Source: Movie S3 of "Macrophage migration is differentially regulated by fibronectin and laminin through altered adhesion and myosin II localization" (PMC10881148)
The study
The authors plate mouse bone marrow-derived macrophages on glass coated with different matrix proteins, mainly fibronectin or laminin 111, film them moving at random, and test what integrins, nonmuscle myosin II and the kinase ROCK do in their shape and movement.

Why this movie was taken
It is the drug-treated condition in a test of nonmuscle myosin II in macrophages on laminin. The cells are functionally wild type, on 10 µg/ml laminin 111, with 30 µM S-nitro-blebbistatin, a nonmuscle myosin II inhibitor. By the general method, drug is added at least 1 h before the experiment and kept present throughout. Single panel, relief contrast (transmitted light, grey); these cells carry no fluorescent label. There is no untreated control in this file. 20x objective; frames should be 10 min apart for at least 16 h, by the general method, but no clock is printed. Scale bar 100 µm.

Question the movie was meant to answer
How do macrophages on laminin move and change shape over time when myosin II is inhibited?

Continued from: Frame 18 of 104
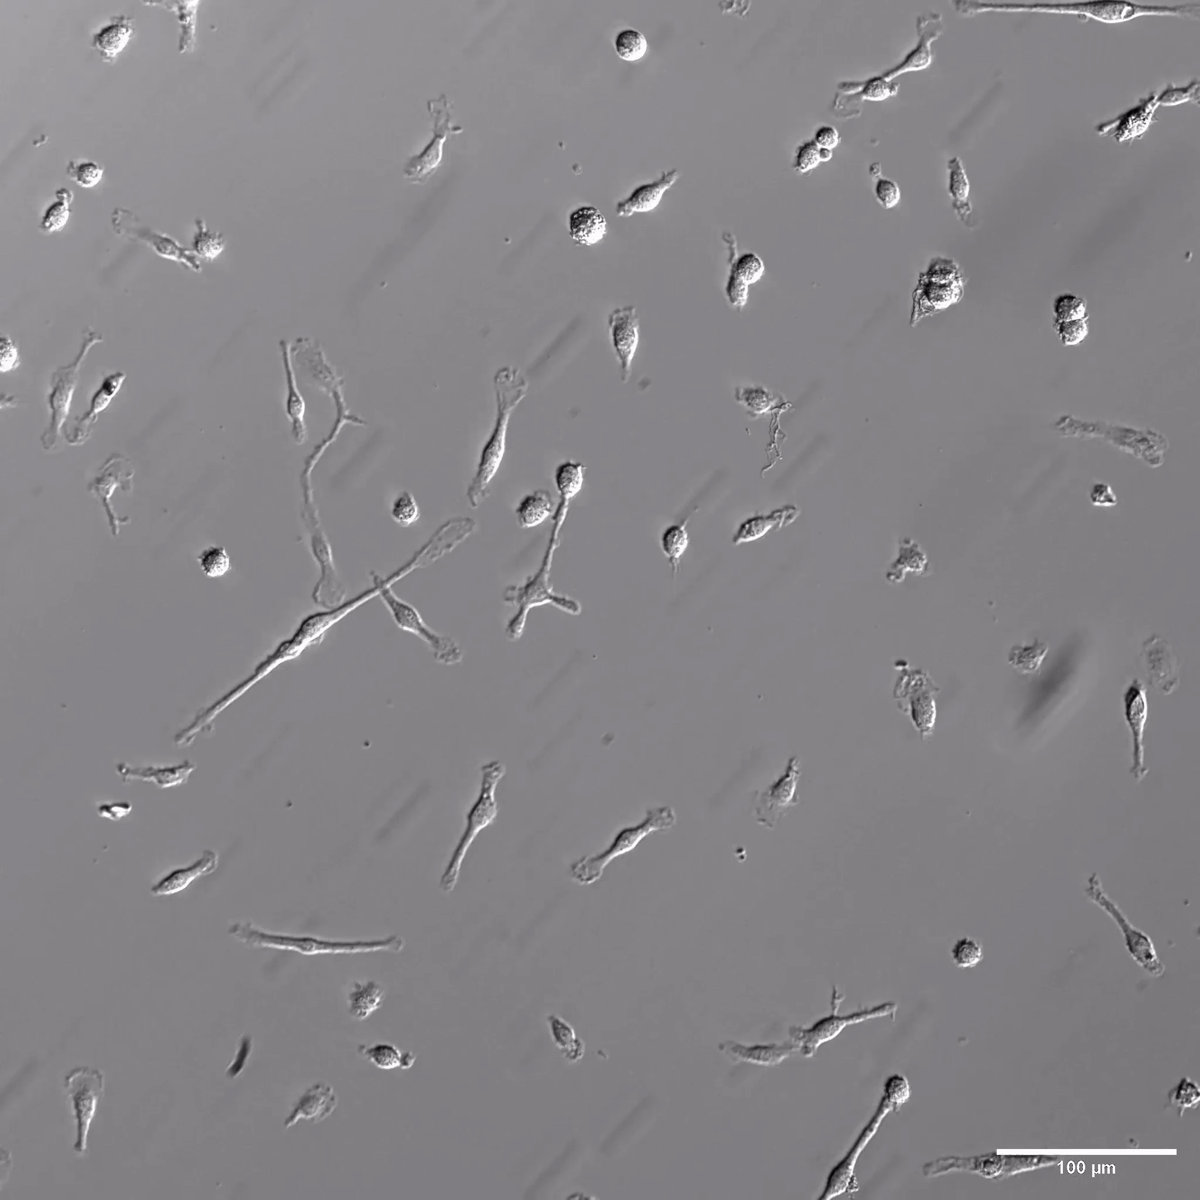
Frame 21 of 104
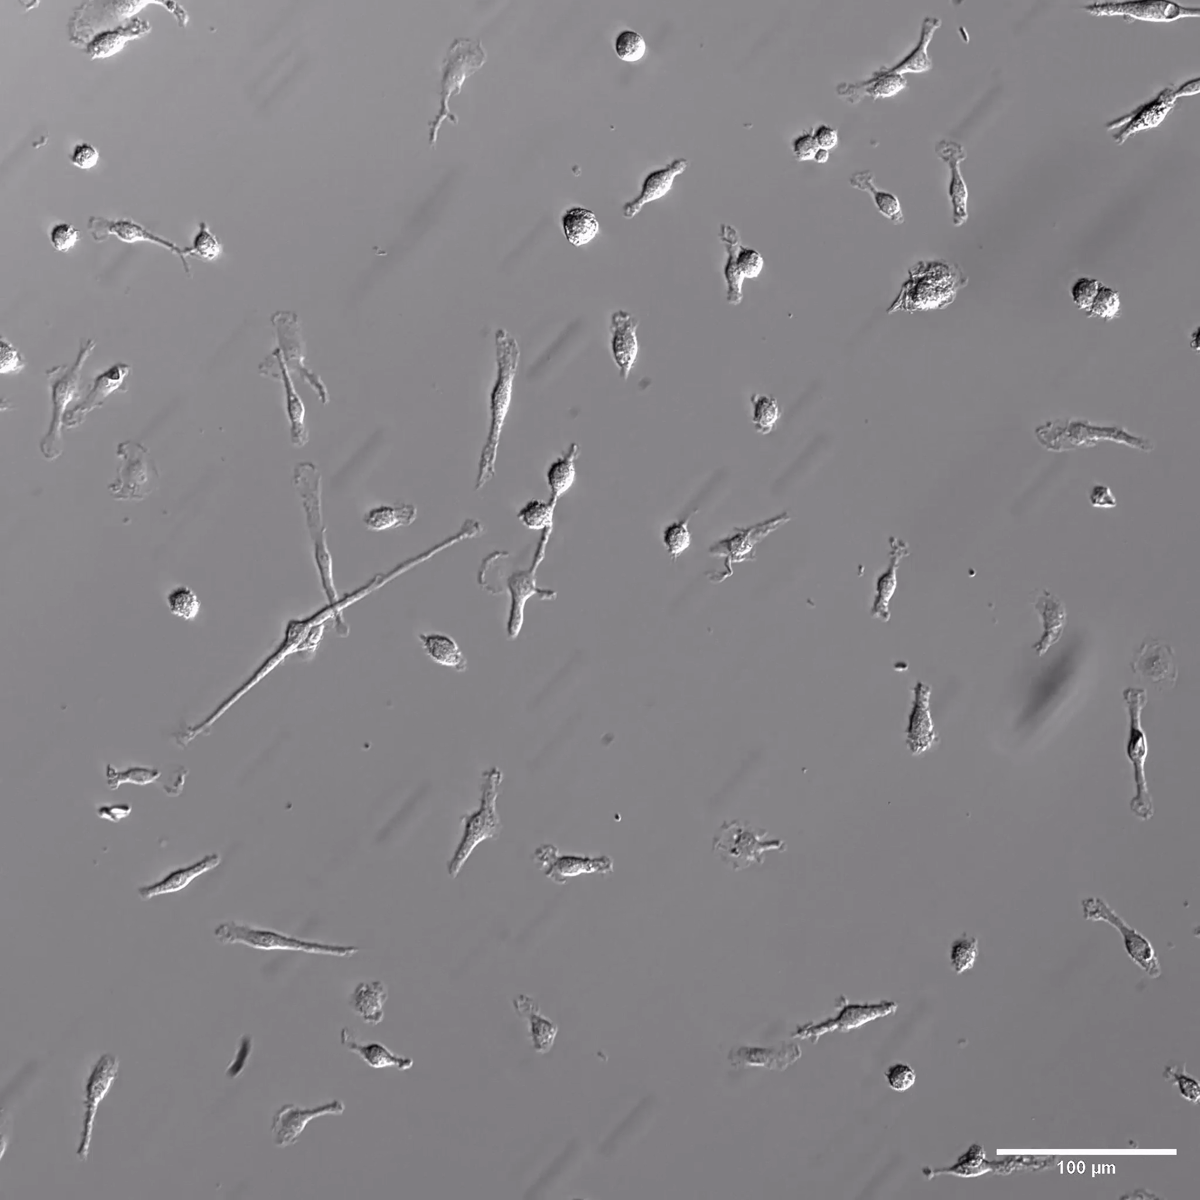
Macrophages are releasing stretched rears abruptly, so crawling under the drug continues as slow stretching followed by sudden recoil. The cell beside the 205 µm spindle lengthens to about 65 µm with its tail held near that spindle, then draws in to roughly 30 µm within 10 min. The horizontal spindle at lower left pulls its trailing end in by about 25 µm while its front gains less than 10 µm. Adhesion failure releasing membrane and cortical tension, or residual myosin, could do this.

A sinuous process about 150 µm long separates within 10 min, and both parts go on forming lamellae. Two cells losing contact is likely, but the thin upper part could be an anucleate fragment; its nucleus is not clear. The lower part crosses the long spindle, which has stopped elongating and narrowed its upper lamella.

The central pair's bridge persists, while its lower cell drops one arm and throws out a thin, curved lamella. A tailed cell at left becomes a crescent, then a flat fan, so elongation is not obligatory here.

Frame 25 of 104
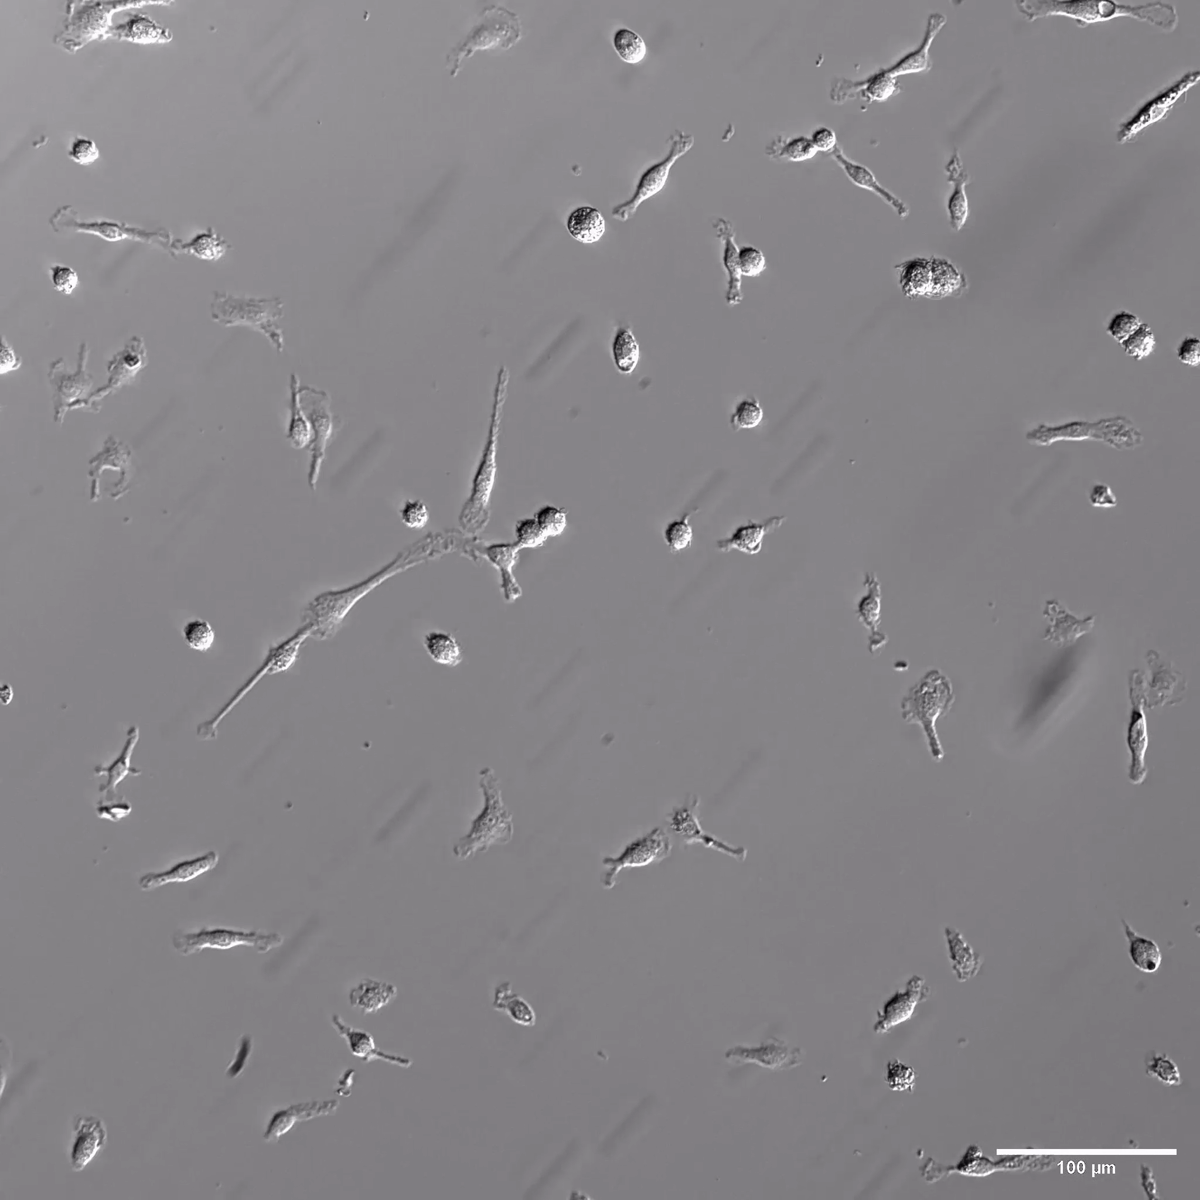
Macrophages now show both halves of crawling in the same cells: rear release keeps up with front advance in some, so weak myosin II activity makes coordination variable rather than absent. The upright spindle near the centre moves its broad lamella from top to bottom within 10 min, then advances about 25 µm while its new tail follows by a similar distance. The horizontal spindle at lower left draws in its rear by about 40 µm as its front gains about 20 µm.

The cell crossing the long spindle frees its tail, which recoils about 60 µm in 10 min, again suggesting sudden adhesion failure.

The 205 µm "spindle" resolves into two bodies joined at a narrow neck, so it was probably two aligned cells, not one extreme elongation. Above it, a flat sheet separates from a cell with a clear body; it may be a very thin cell or a fragment.

The central pair's bridge largely shortens away, bringing its bodies from about 65 to 35 µm apart, by elastic recoil, membrane tension or residual myosin.

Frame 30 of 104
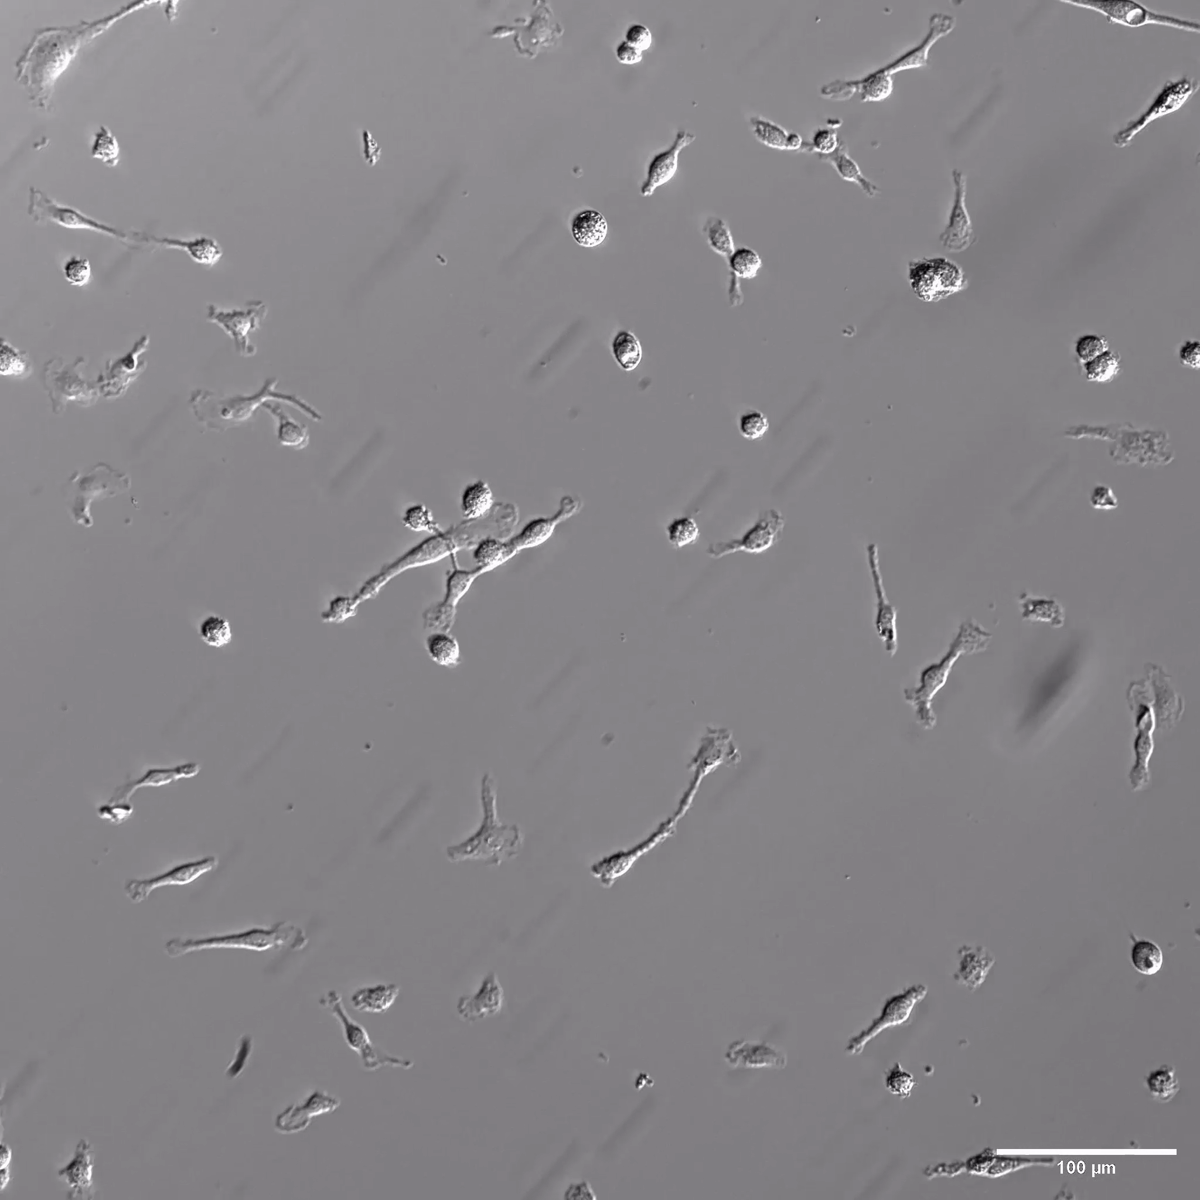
Rear release under the drug now runs at two speeds. The lower of the two aligned cells keeps its tail tip fixed for about 20 min, then recoils nearly 60 µm within 10 min, as expected when adhesions fail under stored tension. The upright cell above them instead draws in from about 90 µm to a near-sphere over 30–40 min, its base staying put. That slower collapse fits gradual de-adhesion with membrane tension or residual myosin; passive snap-back alone is less likely.

Protrusion and spreading continue. Beside these cells, the round pair opens into a chain with a new lamella, and a neighbour stays joined by a thin strand to another round cell. In the lower centre, two cells that began the interval apart meet and align end to end over about 100 µm, so this long outline is two cells in contact.

Near the upper edge, a smooth round cell lengthens, indents on one side and within about 40 min becomes two smaller touching bodies. This is probably a division, begun by a lopsided furrow. Elsewhere blebbistatin blocks cytokinesis (PMC4886532), so furrowing here suggests some myosin II is still active, or that other forces can split the cell.

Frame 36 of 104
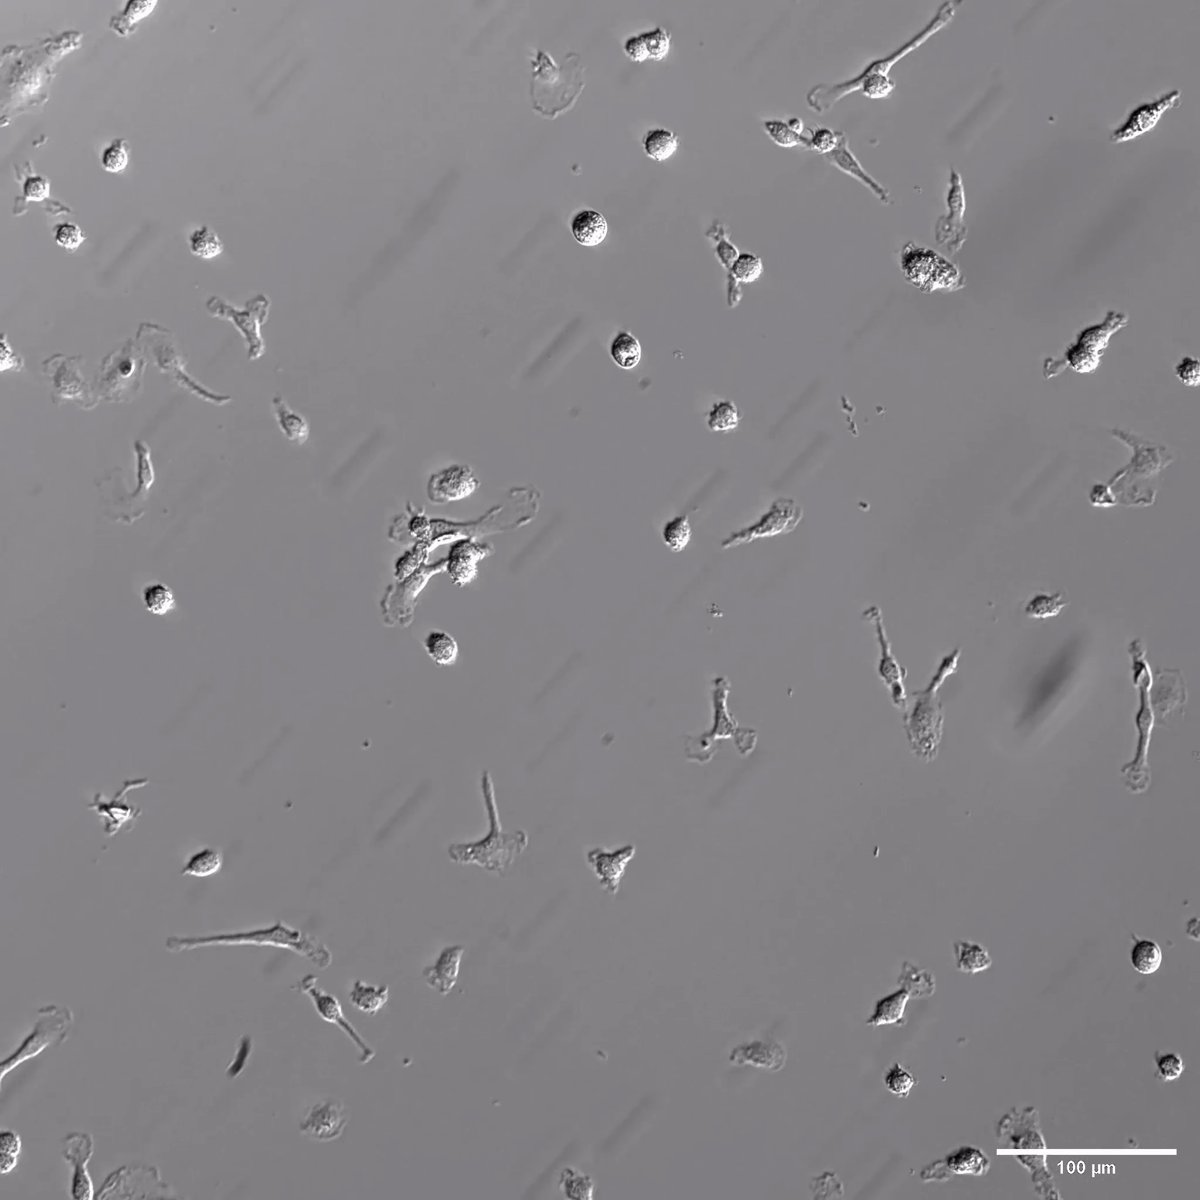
Stretched macrophages let go of one another and recoil, showing that the cells can store and release tension with myosin II inhibited. The lower-central pair's roughly 110 µm outline parts within 10 min, and each half draws in to about 30–40 µm. Both keep remodelling and one regrows three arms. They were separate cells before they touched, so this is a contact failing, not a late abscission. The upper-left spindle likewise parts within 10 min; one half rounds at once while the other keeps ruffles and short arms. There a failing contact or an old bridge remain possible.

The aligned central cells also shorten, bringing the group from about 155 to 105 µm across, while their lamellae still form and shift. Elastic recoil, adhesion turnover or residual myosin could pull them in. The two small bodies near the upper edge stay distinct, as expected if they are daughters.

Adhesive state stays reversible: a lower-left spindle collapses toward a sphere within 10 min, while a long-rounded pair at right elongates just as quickly. Right of centre, an upright cell moves its broad lamella from top to bottom. The T-shaped cell holds its arms throughout, so retraction remains uneven.

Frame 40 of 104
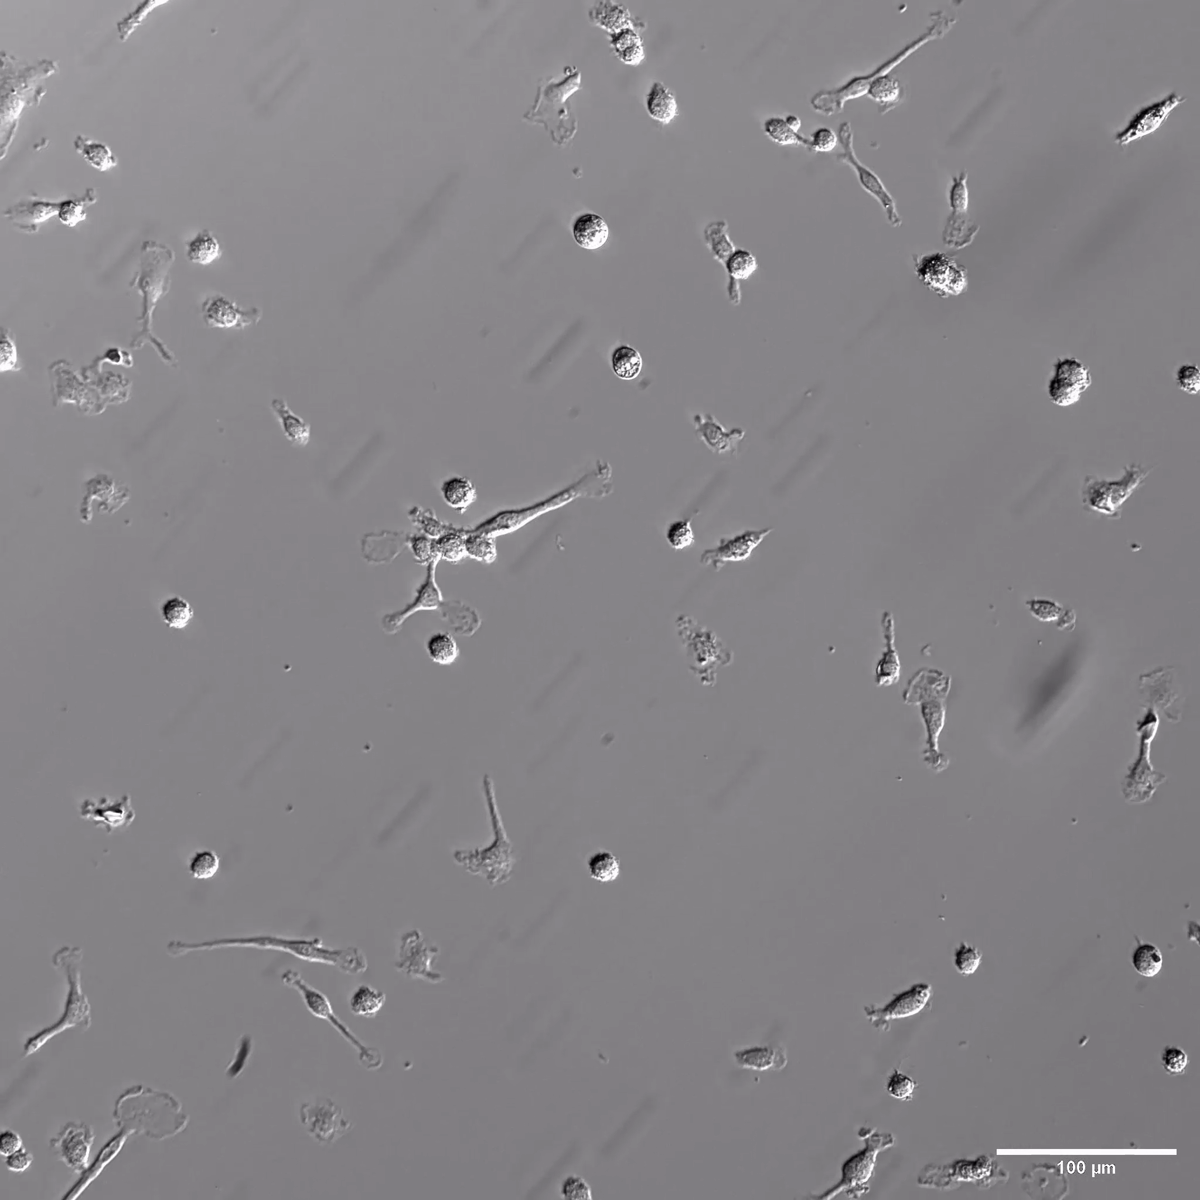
Macrophages under the drug still complete coordinated crawling steps. The tailed cell in the upper-left group advances its lamella about 45 µm over roughly 40 min while its tail follows by about 35 µm, without a snap. Steady rear release is therefore possible here, probably through adhesion turnover, membrane tension or residual myosin.

Other cells remain anchored behind. In the central cluster, one cell drives its front about 45 µm outward and thins into an arm, its base still among rounded neighbours. The horizontal spindle at lower left gains about 20 µm at its front with its far end fixed.

The two cells of the parted lower-central pair diverge: the upper one drops its three arms and crawls about 40 µm toward the top, while the lower rounds within about 20 min. The right-hand pair also rounds again within 10 min, so its elongation was transient. The lower partner of the V-shaped pair reverses its broad lamella, showing front dominance remains switchable.

